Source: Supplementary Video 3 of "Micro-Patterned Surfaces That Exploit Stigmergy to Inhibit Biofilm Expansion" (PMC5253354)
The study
The authors mould parallel furrows into thin PDMS (silicone) films, lay the films on gellan gum-solidified nutrient medium, and film bacterial biofilms spreading in the narrow space between the two. They test furrows of different widths, depths and spacings with two species that move over surfaces in different ways.

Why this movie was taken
It is a time-lapse of the second species, Proteus vulgaris (strain ATCC 13315), which spreads by flagella-driven swarming, on the furrowed part of a film. Furrows are 5 µm wide, 1 µm deep and 10 µm apart; the paper describes furrows as the phase-bright bands. Biofilms were grown on LB gellan gum at 37°C. Phase contrast, no fluorescent marker or stain; single panel, with no smooth-surface control in view. One frame every 2 s for about 500 s; clock (min:s) at top right, 00:00 to 08:18. Scale bar 20 µm. The age of the biofilm at the start is not stated.

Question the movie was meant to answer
How do P. vulgaris cells at the front of a spreading biofilm behave when they meet the furrows?

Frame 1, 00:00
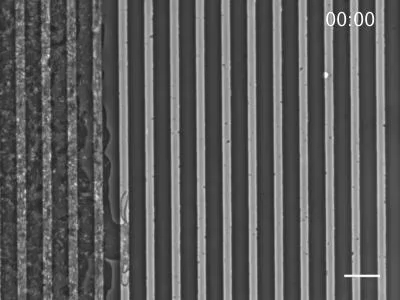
Proteus vulgaris is spreading as a thin biofilm wedged between nutrient gellan gum below and a silicone film above, and its front has just begun to enter a new furrow. In Proteus generally, surface contact turns short rods into long, multinucleate swarmer cells with many flagella. These cells move well mainly as side-by-side rafts in a shared fluid layer, because lone cells struggle to overcome surface friction and capillary forces. Here the furrows offer 1 µm of headroom, about one cell thickness, whereas on the lands between them cells probably have to prise the film off the gum. The furrows run parallel to the front, so the test is whether cells turn and follow them or cross straight over.

At the start, four furrows and the lands between them are already colonised, their texture mottled by densely packed cells. Past the fourth furrow the edge is scalloped, with small lobes pushing onto the next land, perhaps cells together with fluid. Lower down, one lobe has bridged that land, and the fifth furrow holds material on both sides of the bridge, including slender, curved outlines over 10 µm long, consistent with swarmers lying along it. All furrows beyond are empty. A single frame cannot show speed or direction.

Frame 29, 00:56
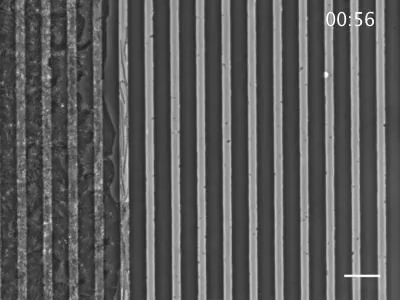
The front answers the first test by turning: what enters the fifth furrow runs along it rather than crossing. Within about 10 s, slender outlines reach roughly 50 µm further along the furrow above the bridge, and by 00:16-00:18 they are at the top of the field. That is about 7 µm/s, far too fast for growth but within the range of swimming Proteus swarmers (median about 13 µm/s in P. mirabilis; PMC7298715). Further groups follow, some as grey columns with a blunt or rounded front, so rafts of long cells carrying their own fluid are likely, though fluid alone wicking along the channel cannot be excluded. If they are swarmers longer than the 5 µm width, the walls probably keep them aligned.

The land behind yields much more slowly. The bridge's upper edge moves only about 10 µm in 56 s and a lobe above it gains about 4 µm between 00:26 and 00:48, but below the bridge most of the visible land is closed by 00:56. Next to the broadened bridge the furrow is now densely packed, probably fed through it. Above, the traffic is sparse and its arrangement changes every few seconds. The sixth furrow stays empty.

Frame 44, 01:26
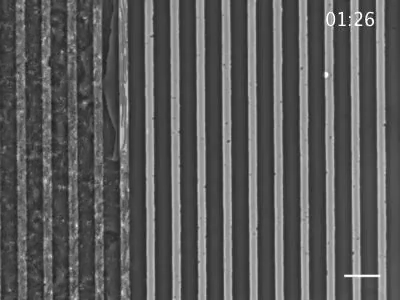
The swarm is closing the strip between the fourth and fifth furrows in a jump rather than a steady creep. The bridge's upper edge barely moves, but by about 01:04 the neighbouring lobe reaches the fifth furrow on its own. The wedge trapped between them closes by about 01:14, so the bridged zone gains roughly 17-20 µm along the land, then holds almost still to 01:26. Such stop-and-go suggests a threshold: cells and fluid probably press against the film until it peels from the gum. Merging of two fluid edges could then close the gap quickly.

The new contact seems to release traffic into the furrow. A grey, blunt-ended column runs up it from beside the new bridge at about 10 µm/s, leaves the field, and by 01:20 the stretch it crossed is mostly bright again with only thin outlines. A passing raft of swarmers with its fluid would do this, whereas steady wicking should leave the channel wet. The packed zone itself extends only in step with the bridge, which supports the idea that it is fed from the side. The sixth furrow remains empty: filling the fifth has not yet carried cells across the next land.

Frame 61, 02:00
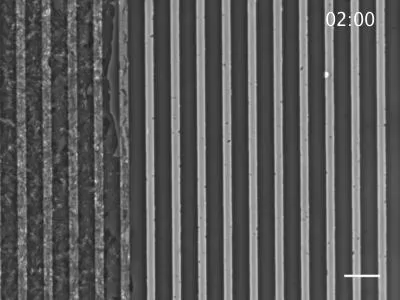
The biofilm now takes over the upper fifth furrow, turning an intermittently used channel into a continuous lane. Bright gaps and streaks persist there until 01:38. By 01:44 almost the whole stretch above the packed zone, roughly 90 µm, is grey and dimmer than the empty furrows, and this time it stays so. Change this fast suggests fluid filling the last air gaps. It need not be fluid alone: fine detail in the lane keeps changing from frame to frame, about two-thirds as strongly as in long-colonised furrows, so cells are probably already moving in it or being carried by flow.

Distinct cells then become visible: short, dark, variously tilted outlines are scattered along the lane by 02:00. The extra liquid may free cells from surface tension so they can swim.

On the land behind, the upper edge of the bridged zone stays nearly fixed, while a rounded lobe bulges from the fourth furrow. Near the lower edge of view, a slight swelling beyond the fifth furrow from about 01:44 may be a first push onto the next land. The sixth furrow is still empty.

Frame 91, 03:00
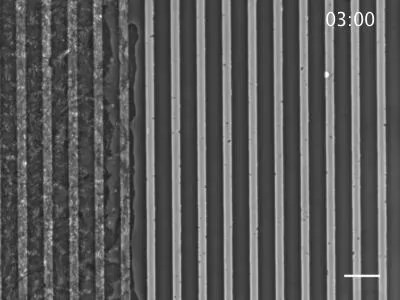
The swarm is now moving sideways out of the fifth furrow along a broad front, so that furrow seems to act as a channel filled lengthwise before it spills over. First the gap behind it shrinks: the advancing lobes have left only small pockets and cusps by 02:20, and these largely disappear later, probably as fluid edges merge. Smooth patches remain on that land at 03:00, so dense cells still lag behind.

From about 02:20, small dark bulges emerge onto the next land, then join into a scalloped strip roughly 150 µm long but only about 3-5 µm wide. That is around 0.1 µm/s, far slower than the runs along the furrow, so the land, not swimming speed, probably limits the advance. Pressure from fluid and crowding cells may be peeling the film. The smooth paler margin ahead is probably mostly a phase halo, because the same species on a smooth film in the companion movie has a similar bright rim directly against packed cells.

Mottling thickens in the fifth furrow as more cells enter. The sixth is still empty.

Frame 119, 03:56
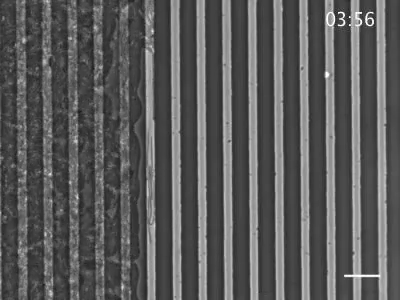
The swarm has entered the sixth furrow by crossing the land at one place, near the upper edge of the field, and then turning. There a lobe from the fifth furrow closes the pale margin by about 03:24-03:28. At 03:30 a small rounded bulge appears in the sixth furrow's near wall, directly opposite that lobe; by 03:34 it has become a plug across the furrow that spreads both ways along it. By 03:36 it covers about 27 µm (roughly 5 µm/s), then the dense, mottled front stalls at a sharp edge, perhaps a pinned meniscus.

From about 03:48 a sparse group leaves this front and runs along the furrow at about 10-15 µm/s, its tip roughly 110 µm ahead by 03:56. Its long, parallel outlines travel together, and the stretch behind them returns almost to the brightness of the empty furrow. That fits a raft of long swarmers, probably with some fluid, better than wicking from the front, which should leave a wetted trail.

Elsewhere the strip leaving the fifth furrow gains only 2-4 µm. Its small bulges merge into longer, smooth lobes separated by cusps, as expected if surface tension rounds a fluid edge while the film resists peeling.

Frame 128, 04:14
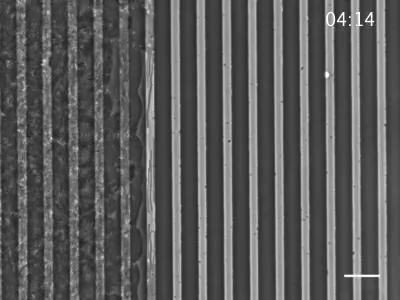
The sixth furrow is now a runway along its whole visible length, although few cells have yet packed into it. By 04:00 the travelling group reaches the lower edge of the field, still moving at about 8-10 µm/s, while the dense, mottled front stays near where it stalled. A second group leaves that front at about 04:00 and gets some 35 µm further by 04:08, with a blunt front. After the first group passes, the furrow is briefly almost as bright as when empty, then long, stepped outlines accumulate and rearrange every few seconds to 04:14. Successive rafts of swarmers would give this pattern; some of the outlines are probably the edges of fluid they bring and of air between them.

On the land behind, several lobes further down the field bulge to within about 2 µm of the sixth furrow between 04:00 and 04:14, leaving pale cusps between them, so more crossings are being prepared beside the channel. A few dark clusters emerge from the fifth furrow into the otherwise smooth strip, so dense cells seem to trail its edge there. The seventh furrow remains empty.

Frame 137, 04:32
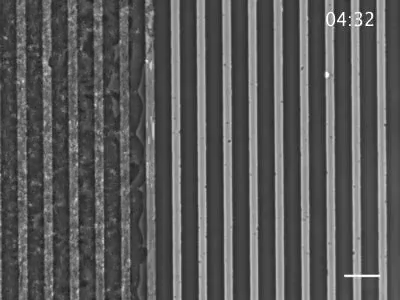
The biofilm now occupies the sixth furrow continuously, repeating what happened in the fifth. The thin outlines break up from about 04:20, and by 04:24 the stretch just beyond the stalled front has turned dimmer and more even. Bright streaks persist further along until 04:28, and by 04:32 most of the furrow is grey, with only a few short bright pieces left. These pieces change place within seconds, as shrinking or shifting air pockets would, so fluid is probably filling the gaps that moving groups left.

Dense cells lag: the mottled front gains only about 5-10 µm, while most of the lane stays finely speckled.

The land behind gives way at a second place. Near the lower end of the field a dark-fronted lobe about 8 µm wide pushes from about 04:26 and touches the sixth furrow by about 04:30, so this furrow can now be supplied from the side as well as lengthwise. Other lobes keep their scalloped edge, and dark cell clusters bulge into the smooth strip from the fifth furrow. The seventh furrow is still empty.

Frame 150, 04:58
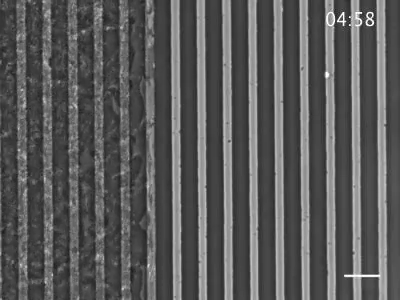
The swarm is linking up across the land between the fifth and sixth furrows, and cells are now populating the sixth. Bright streaks regroup into a stretch of roughly 30 µm by 04:40 and are mostly gone by 04:44, with short ones flickering further along, probably as the last air pockets fill or are displaced. The dense front gains about 10 µm by then and stalls again.

The second crossing widens quickly, and dark, elongated outlines appear in the furrow right beside it from about 04:34, so cells probably enter sideways there rather than travelling down from the dense front. By 04:44 other lobes also abut the furrow, leaving pale wedges at the cusps. One of these collapses between 04:54 and 04:58, while others persist; fluid edges probably merge suddenly once they meet, as happened one furrow back.

By 04:58 short dark outlines dot the lower sixth furrow, with a smoother stretch between them and the dense front. Even this smooth stretch changes constantly in fine detail, so it is probably not still, cell-free liquid. The seventh furrow is still empty.

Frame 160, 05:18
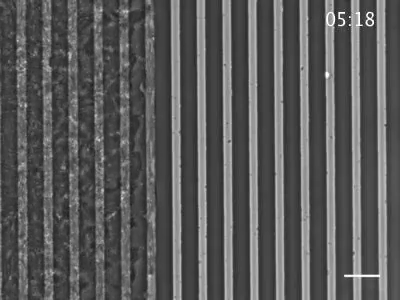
The swarm is consolidating: cells appear to be following the smooth lobes across the land behind the sixth furrow and settling into the furrow itself, while the first sign of the next push appears. On this land, darker rounded patches spread more widely beside the fifth furrow from about 05:02, leaving a wavy, paler ribbon and a few persistent wedges. These are probably dense clusters of cells pushing into a thinner layer that arrived first, though changes in fluid thickness under the film could also darken it.

In the sixth furrow, fine streaks run lengthwise and shift within seconds, consistent with long swarmers aligned by the walls. A smoother stretch remains below the formerly sharp front, which is now harder to distinguish, so packing still trails that in the fifth furrow. Further back, bright and dark texture reshuffles constantly, so the colonised region stays motile and can probably keep supplying cells forward. From about 05:14 a thin dark sliver, under 1 µm wide, lines the leading side of the sixth furrow below its middle, so a crossing of the next land may already be starting. The seventh furrow is still empty.

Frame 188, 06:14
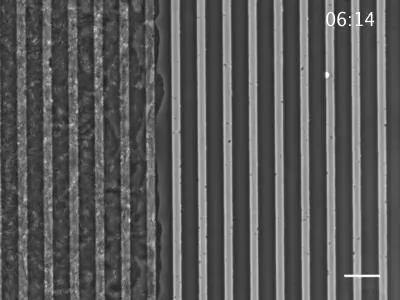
The swarm is spilling sideways out of the sixth furrow, repeating the pattern seen at the fifth: fill the channel lengthwise, then push onto the land. Tiny dark bulges line several parts of its leading side by 05:24-05:30, and more emerge further up by 05:56. By 06:14 they form a scalloped fringe, mostly 1-3 µm wide, with one lobe almost 30 µm long reaching roughly 5 µm, half the land. That lobe grew at around 0.1-0.2 µm/s, again far slower than movement along the furrow. The paler margin ahead is probably mostly a phase halo, though slight lifting of the film cannot be excluded.

The first bulges came about 30-35 s after the furrow turned grey along its length, as they did at the fifth furrow, so pressure from accumulating cells and fluid may need to build before the film peels. The sixth furrow has meanwhile become more mottled, as expected if cells keep packing in. Behind it, the pale ribbon breaks into shorter patches, so the land there is still filling. The seventh furrow stays empty.

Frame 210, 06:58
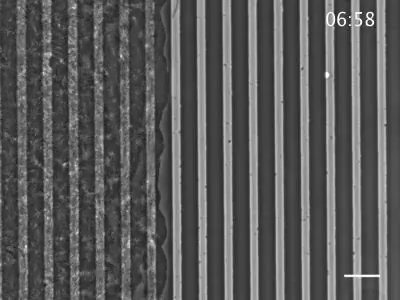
The swarm has probably just reached the seventh furrow, about three and a half minutes after the sixth was entered. A thin, curved outline appears in it at 06:58 at the upper edge of the field, having been absent at 06:56. It could be a long swarmer or the edge of fluid arriving from just outside the view. One furrow per roughly 210 s is only about 0.07 µm/s across the pattern, so the slow crossing of lands and refilling of channels, not swimming, sets the pace.

On the land ahead, the fringe has widened into lobes reaching about 5-7 µm. The upper ones have merged into a stretch of roughly 55 µm, and its foremost lobe already rests against the seventh furrow from about 06:46 without entering it. That pause suggests a brief barrier at the furrow's lip, perhaps a pinned fluid edge. Lower lobes still stand apart, as expected if the film peels at separate points.

Behind, finer mottling thickens in the sixth furrow and most of the pale ribbon disappears, so cells are probably still packing in to support the next push.

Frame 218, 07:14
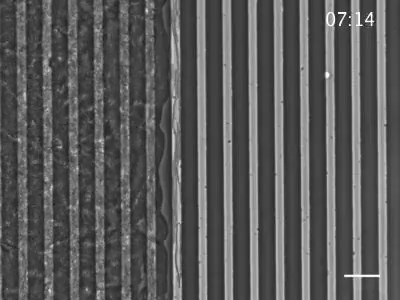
The swarm enters the seventh furrow at three places and turns along it. Besides the entry at the upper edge of view, at 07:00 a dark, round-tipped finger pushes obliquely into the furrow from the lobe that had been resting against it. By 07:02 it has become a tongue about 20 µm long with a rounded tip, bending along the channel toward the stretch already entered, and by 07:04 a curved line still joins it to the land. This could be long, flexible swarmers turning at the furrow wall, or a narrow stream of fluid carrying them. P. mirabilis swarmers are known to be highly flexible (PMC6786863).

By 07:06 outlines line the upper 50 µm or so. From 07:04 others enter at the lower edge of view and run up the furrow at about 9 µm/s, far too fast for growth. Nearly the whole visible length is threaded by 07:12-07:14. The furrow is still bright and streaky, not evenly grey, so few cells have packed in. Lobes on the land behind barely move, so the land remains the slow step. The eighth furrow is empty.

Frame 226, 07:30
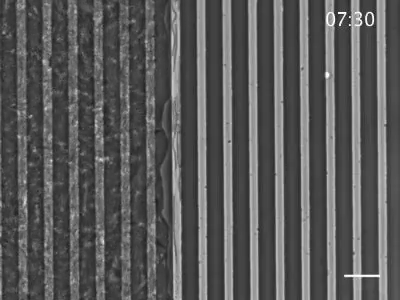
The seventh furrow carries traffic but is not yet filled. One long outline with a rounded leading tip runs steadily up the furrow from the lower part of the view, covering about 65 µm between 07:10 and 07:28 (about 3.6 µm/s). Stretches about 20 µm long near the upper end (07:18-07:20) and lower end (07:24-07:34) return to the brightness of the empty furrow after outlines leave them. Directed movement that leaves the channel bright fits flexible swarmers or small rafts carrying a little fluid better than air pockets shifting at random. Some outlines scalloped along the wall could still be menisci.

On the land behind, the swarm gains contact with this furrow, mainly near the lower edge of view: the pale margin that separated the lobes there has almost gone, while the middle lobes hold their scalloped edge. From about 07:26 a thin dark line extends from the sixth furrow into a middle lobe, possibly a swarmer following the fluid. Most lobes still look smooth, so dense cells probably lag. The eighth furrow stays empty.

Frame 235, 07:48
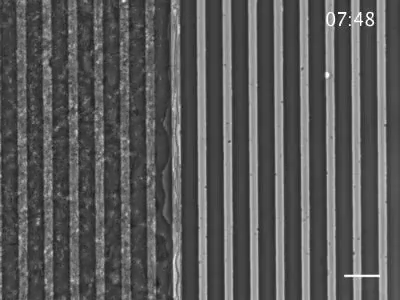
The swarm is tightening its hold on the land behind the seventh furrow, but that furrow is still not flooded 50 s after the first outlines appeared in it. Its long, wavy outlines rearrange every few seconds. Plain bright stretches persist between them until about 07:44, and by 07:48 outlines thread nearly the whole lane. It remains brighter than the colonised furrows, so air is probably still trapped and few cells have packed in.

On the land, the upper pale pocket shrinks noticeably by 07:40 and the larger one below shortens at its ends. Their loss from the edges inward suggests fluid zipping the gaps closed where lobes already touch the furrow, with the film still resisting between them.

The dark line I took for a possible swarmer stays put until about 07:36 and is gone by 07:40, so it could equally have been a seam between two merging lobes. Nearer the lower edge of view, a darker patch beside the sixth furrow is probably a cell cluster following the fluid. The eighth furrow is empty.

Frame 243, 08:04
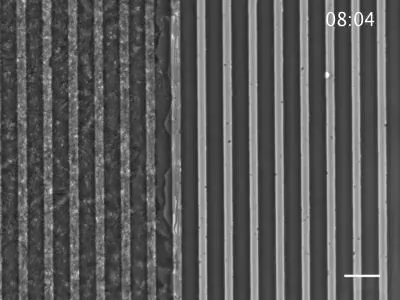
The swarm is now filling the seventh furrow, about a minute after outlines first appeared there, so the sequence seen in the fifth and sixth is repeating. From about 07:50 the upper part and then some lower stretches turn grey and stay so. The remaining bright streaks shorten and shift, and by 08:04 only a few pieces remain, as expected if fluid displaces the last air. Much of the lane is still smooth, so few cells have packed in there.

Cells also arrive from the side. Near the lower edge of view a dark, wavy-edged patch, probably a dense cell cluster, spreads from the sixth furrow across the land and reaches the seventh by about 08:00. Dark, mottled material then appears in the furrow right beside it. Smaller patches start near the top of view by 08:02. The two pale pockets beside the seventh furrow persist, so the film still resists there.

Further back, fine oblique streaks cross lands at 08:02-08:04, as at several earlier moments, perhaps aligned rafts. If so, furrows steer cells less once the lands are wet and crowded. The eighth furrow is empty.

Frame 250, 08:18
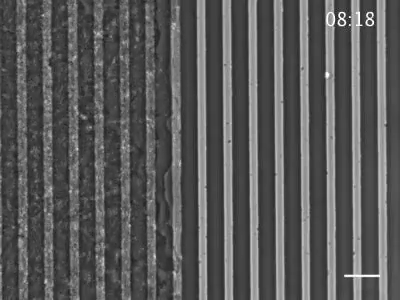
The swarm has now filled the seventh furrow along essentially its whole visible length, completing the sequence seen in the fifth and sixth. The last bright streaks regroup until about 08:08, shrink to short pieces by 08:14, and are almost gone by 08:16-08:18, as expected if trapped air is displaced or dissolves. Filling took about 80 s from the first outlines. Most of the lane is smooth and only faintly speckled, but dark, mottled material, probably packed cells, sits beside the lower crossing.

On the land behind, the upper pale pocket shrinks and the lower one shortens, while the darker, wavy-edged patch that bridges the land near the lower edge of view broadens toward the lower pocket.

The oblique streaks further back fade by about 08:12, so any aligned rafts were brief and are weak evidence that steering relaxes there.

The eighth furrow is still empty as the movie ends. In this view, the front repeatedly crosses a land at a few points, spreads quickly along the furrow it reaches, and only then slowly crosses the next land, with dense cells filling in behind.

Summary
*Proteus vulgaris* spreads under the film as a wet swarm that repeats one cycle: it crosses a land at a few points, runs along the furrow it reaches, fills it, then slowly pushes onto the next land. At 00:00 four furrows were colonised and one bridge had reached the fifth. Thin outlines ran along that furrow within seconds, it turned lastingly grey by 01:44, and distinct cells followed. From about 02:20 the swarm pushed scalloped lobes onto the next land. One lobe entered the sixth furrow at 03:30; that furrow was mostly grey by 04:44 and dotted with cells by 04:58, helped by a second crossing at about 04:30. Bulges left it from about 05:14. The seventh was entered near 06:58 at several places and filled by 08:18, with dense cells only beside a crossing and the eighth still empty.

Spread along furrows reached about 4-15 µm/s, whereas lobes crossed lands at roughly 0.1-0.2 µm/s. Furrows probably offer headroom for fluid and swimming cells, while on lands the swarm must probably peel film from gum. Net advance was therefore only about 0.07 µm/s, roughly one furrow per 210 s.

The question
The front turns and spreads along each furrow before crossing to the next, so furrows guide it and the lands delay it. The movie answers partly: clearly for the front as a whole, less so for single cells. The best evidence is 00:00-00:18, 03:30-04:00 and 06:58-07:14 for turning and spread along furrows, and 02:20-03:24 and 05:14-06:46 for slow crossing. Furrows do not confine the swarm, which eventually crosses every land it meets. Many outlines move in a directed way and leave the furrow bright behind them, as swarmers or rafts would, but some are probably fluid edges, so single-cell alignment remains uncertain. This movie has no smooth control. In the companion movie the front advanced about 0.09 µm/s on smooth film but only about 0.013 µm/s across furrows; the present front moved about as fast as that smooth one, so the size of the delay varies between recordings.

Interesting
1. Sparse groups run far ahead of the dense front, and the furrow behind them returns almost to its empty brightness (03:50-04:00, 07:18-07:34). Rafts of long swarmers carrying their own fluid fit best, at speeds within the swimming range of *P. mirabilis* (PMC7298715); moving slugs of fluid remain possible. Confidence is moderate. Test: label cells and fluid separately, then compare wild type, non-flagellated mutants and cell-free swarm fluid.

2. Crossing is stop-and-go. Lobes appeared about 30-35 s after the fifth and sixth furrows turned grey, gaps closed in jumps (01:04-01:14, 04:54-04:58), and a lobe rested at the seventh furrow for about 14 s before entering. This suggests a pressure or adhesion threshold for peeling the film and perhaps pinning at the furrow's lip. The pattern is clear; the mechanism is a guess. Test: vary film stiffness or adhesion and measure film height by interference microscopy.

3. Dark, wavy-edged patches spread into smoother land already invaded (05:02-05:18, 07:50-08:18), and dark material appears in the furrow where one reaches it. They may be cohesive groups of swarmers, or changes in film height. Confidence is moderate to low. Test: track sparsely labelled fluorescent cells at high frame rate.

